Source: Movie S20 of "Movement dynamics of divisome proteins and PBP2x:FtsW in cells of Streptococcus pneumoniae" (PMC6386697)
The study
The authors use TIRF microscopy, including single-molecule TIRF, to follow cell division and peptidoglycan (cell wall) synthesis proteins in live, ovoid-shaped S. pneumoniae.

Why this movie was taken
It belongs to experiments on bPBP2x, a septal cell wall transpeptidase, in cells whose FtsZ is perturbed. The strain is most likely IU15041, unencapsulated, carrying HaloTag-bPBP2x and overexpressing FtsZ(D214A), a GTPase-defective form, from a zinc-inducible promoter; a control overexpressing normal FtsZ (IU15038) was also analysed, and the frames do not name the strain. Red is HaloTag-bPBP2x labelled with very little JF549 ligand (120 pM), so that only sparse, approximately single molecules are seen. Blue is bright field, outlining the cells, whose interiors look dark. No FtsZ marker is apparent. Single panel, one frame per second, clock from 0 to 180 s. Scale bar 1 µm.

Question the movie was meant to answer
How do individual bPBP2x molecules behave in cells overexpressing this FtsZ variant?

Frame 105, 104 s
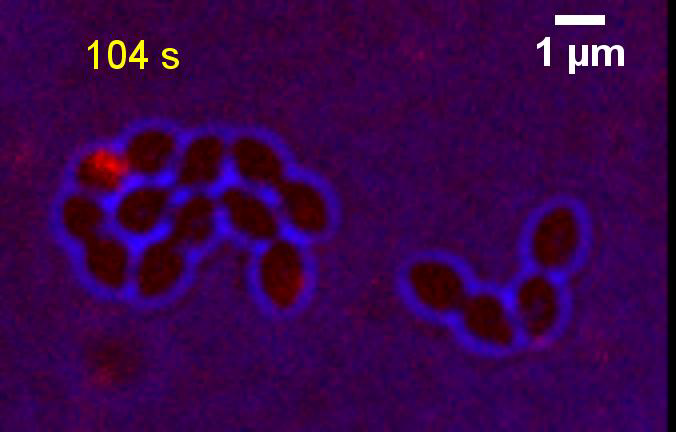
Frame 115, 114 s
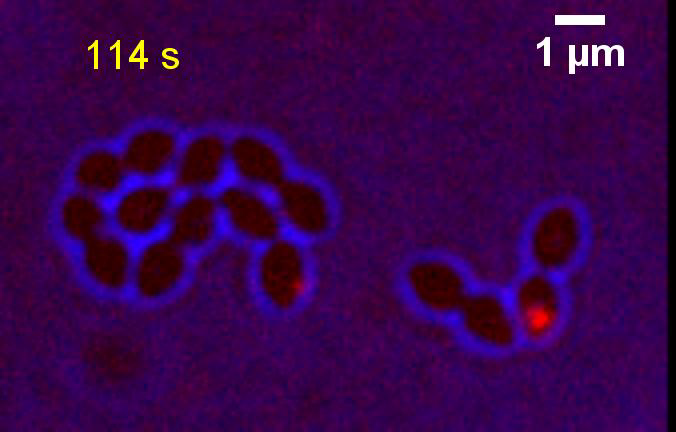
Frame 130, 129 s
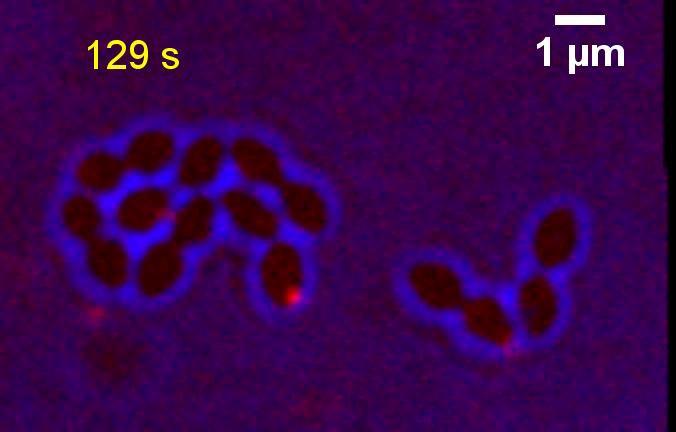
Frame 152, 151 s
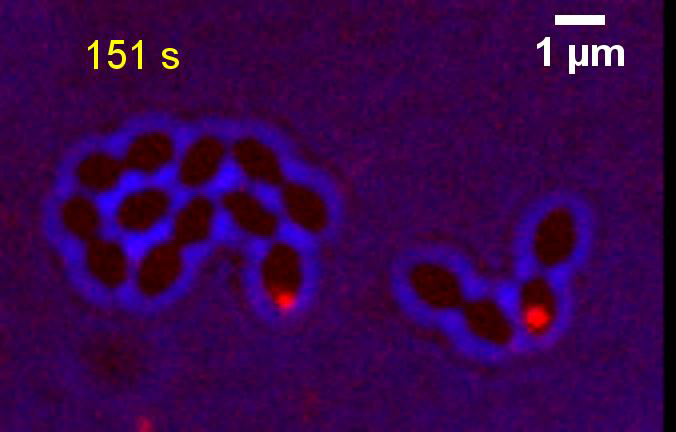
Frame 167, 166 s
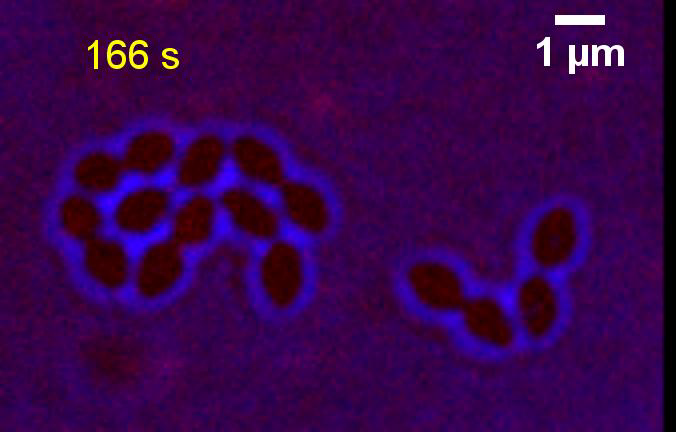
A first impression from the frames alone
A single bPBP2x travels in one direction along the cell edge to a pole instead of around midcell. Frames: a compact spot advances about 0.65 µm in roughly a minute (11-12 nm/s), never reverses, rounds the pole and disappears between one frame and the next, while the cell stays still. Established: active bPBP2x normally circles the midcell septum with FtsW, and FtsZ(D214A) overexpression is reported to misplace planes of wall synthesis. Inference: the enzyme may be building wall on a tilted, displaced or polar plane, so processive synthesis may not need a normal midcell ring. Alternatives are slow drift of a large membrane complex, dye creeping in the gap outside the wall, or a normal ring in a cell whose long axis is misjudged. The strain is inferred.

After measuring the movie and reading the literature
Wall-building enzyme glides off-centre toward a pole
In one pneumococcus making too much of a faulty division protein, a single wall-building enzyme glided steadily from one side of the cell to near its tip instead of around the middle; the movement is real, and the authors already show this same molecule as their example of a misplaced path.

What could not be tested comes first. This is one molecule in one cell of one FtsZ(D214A) movie. No FtsZ or wall-synthesis marker was imaged, and no inhibitor was applied, so what moves the molecule, and what lies beneath it, is unknown from these frames.

The movement itself is real. bPBP2x normally circles midcell. Here a faint spot appears on one flank near frame 97, about 130 nm poleward of the cell's centre, and is last seen at frame 164, about 624 nm poleward and just across the long axis. It covers 651 nm between frames 101 and 164 at 11.2 nm/s, r = 0.99, without reversal, while the cell moves 2 nm or less. It is the only clearly directional track of 3 long ones in the field. The path lies 40-41° from the long axis at four mask thresholds; my earlier 56° came from a mask that included the neck. The spot barely rounds the pole. One measurement is less clean: the second half alone fits a slower 8.3 nm/s plus diffusion.

Controls agree, in small numbers. In Movie S16, an FtsZ+ control, 4 of 9 long tracks are directional at 10-24 nm/s; 2 can be assigned to a plane and both cross near midcell, while 5 of 9 are stationary. In Movie S18, an FtsZ(G107S) mutant, the only long track heads from a junction into the cell. In methicillin Movie S22, no cell spot runs, though a background spot drifted 218 nm.

A misplaced plane of synthesis explains this best. FtsZ(D214A) overexpression puts wall labelling on aberrant planes, and the speed fits bPBP2x in this strain, 15.9 ± 8.7 nm/s. Carriage by FtsZ is less likely, since its mean is 3.4-4.9 nm/s, but its tail covers 11 nm/s, so speed alone does not rule it out. Active synthesis by this molecule is inferred from methicillin sensitivity in an FtsZ+ strain, not shown here.

The finding is already published. SI Fig. S24B shows this cell and molecule, with the same neighbours, the same start and end at about 95 and 163 s, and the same stray flash at about 57 s. Its legend marks 'an aberrant plane of HT-bPBP2x movement' at about 10 nm/s. A second mutant's long-axis example is in Fig. S22C. The papers opened on other species concern movement at division sites. Whether such a path needs FtsZ remains open, but this movie cannot answer it.

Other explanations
(1) Carried by FtsZ(D214A) filaments, about 9%: mean FtsZ speed is only 3.4-4.9 nm/s (Figs S24A, S25A-B), but its distribution has a tail covering 11 nm/s and, in S25B, reaching about 45 nm/s, so speed does not exclude it. The population result (bPBP2x about 5x faster than FtsZ) argues against it. Needs FtsZ co-imaging.
(2) Normal or nascent ring in a cell whose axis or division stage is misjudged, about 8%: 40-41° to the axis and travel from L130 to about L630 hold at four mask thresholds, against a perpendicular ring; cell tilt in depth cannot be tested in 2D.
(3) Slow drift of a membrane complex or dye creeping outside the wall, about 4%: the MSD exponent and lack of reversal oppose diffusion over the whole track, and the spot centre lies 40-128 nm inside the bright-field outline. The diffusive term in the second half and the lack of a dye-only control leave it open. A background spot in S22 gave 218 nm at 5.0 nm/s, r 0.72, so weak directed-looking runs can arise off cells, though shorter, slower and less linear.
(4) Stage drift or processing artefact, under 1%.

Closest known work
PMC6386697 (opened) is nearest: same molecule, same reading, about 10 against my 11.2 nm/s. Left as new: only sub-pixel numbers (path angle 40°, MSD, intensity), no new biology.
PMC10994846, S. aureus (opened at passages): by abstract, processive synthase movement independent of FtsZ treadmilling; differs in organism and is at the division site.
PMC10994842, B. subtilis (opened at passages): by abstract, PBP2B motion driven by wall synthesis with partial dependence of processivity on treadmilling; no polar path in passages read.
PMC12214887, S. pneumoniae (opened at passages): FtsW:PBP2x moves round septal rings and slows in competence; no aberrant-plane path in passages read.

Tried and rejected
First detector pass in S20 gave many false 'tracks' at the crop edge (y about 118); rerun with a clean crop. First mask included the neck, giving a wrong axis (17° tilt) and path angle of 56°; corrected to 40-41°. My earlier statement that the speed clearly exceeds FtsZ(D214A) filaments is narrowed after seeing the tail in Fig. S25B. Other long tracks in S20 are not directional in the same sense: frames 1-33 stationary (net 21 nm); frames 30-50 net 134 nm, 8.1 nm/s, r 0.93, short and in a cell junction. In S16, 5 of 9 long tracks are stationary, so stationary bPBP2x is also common in the control. Drift, repeats and saturation rejected.

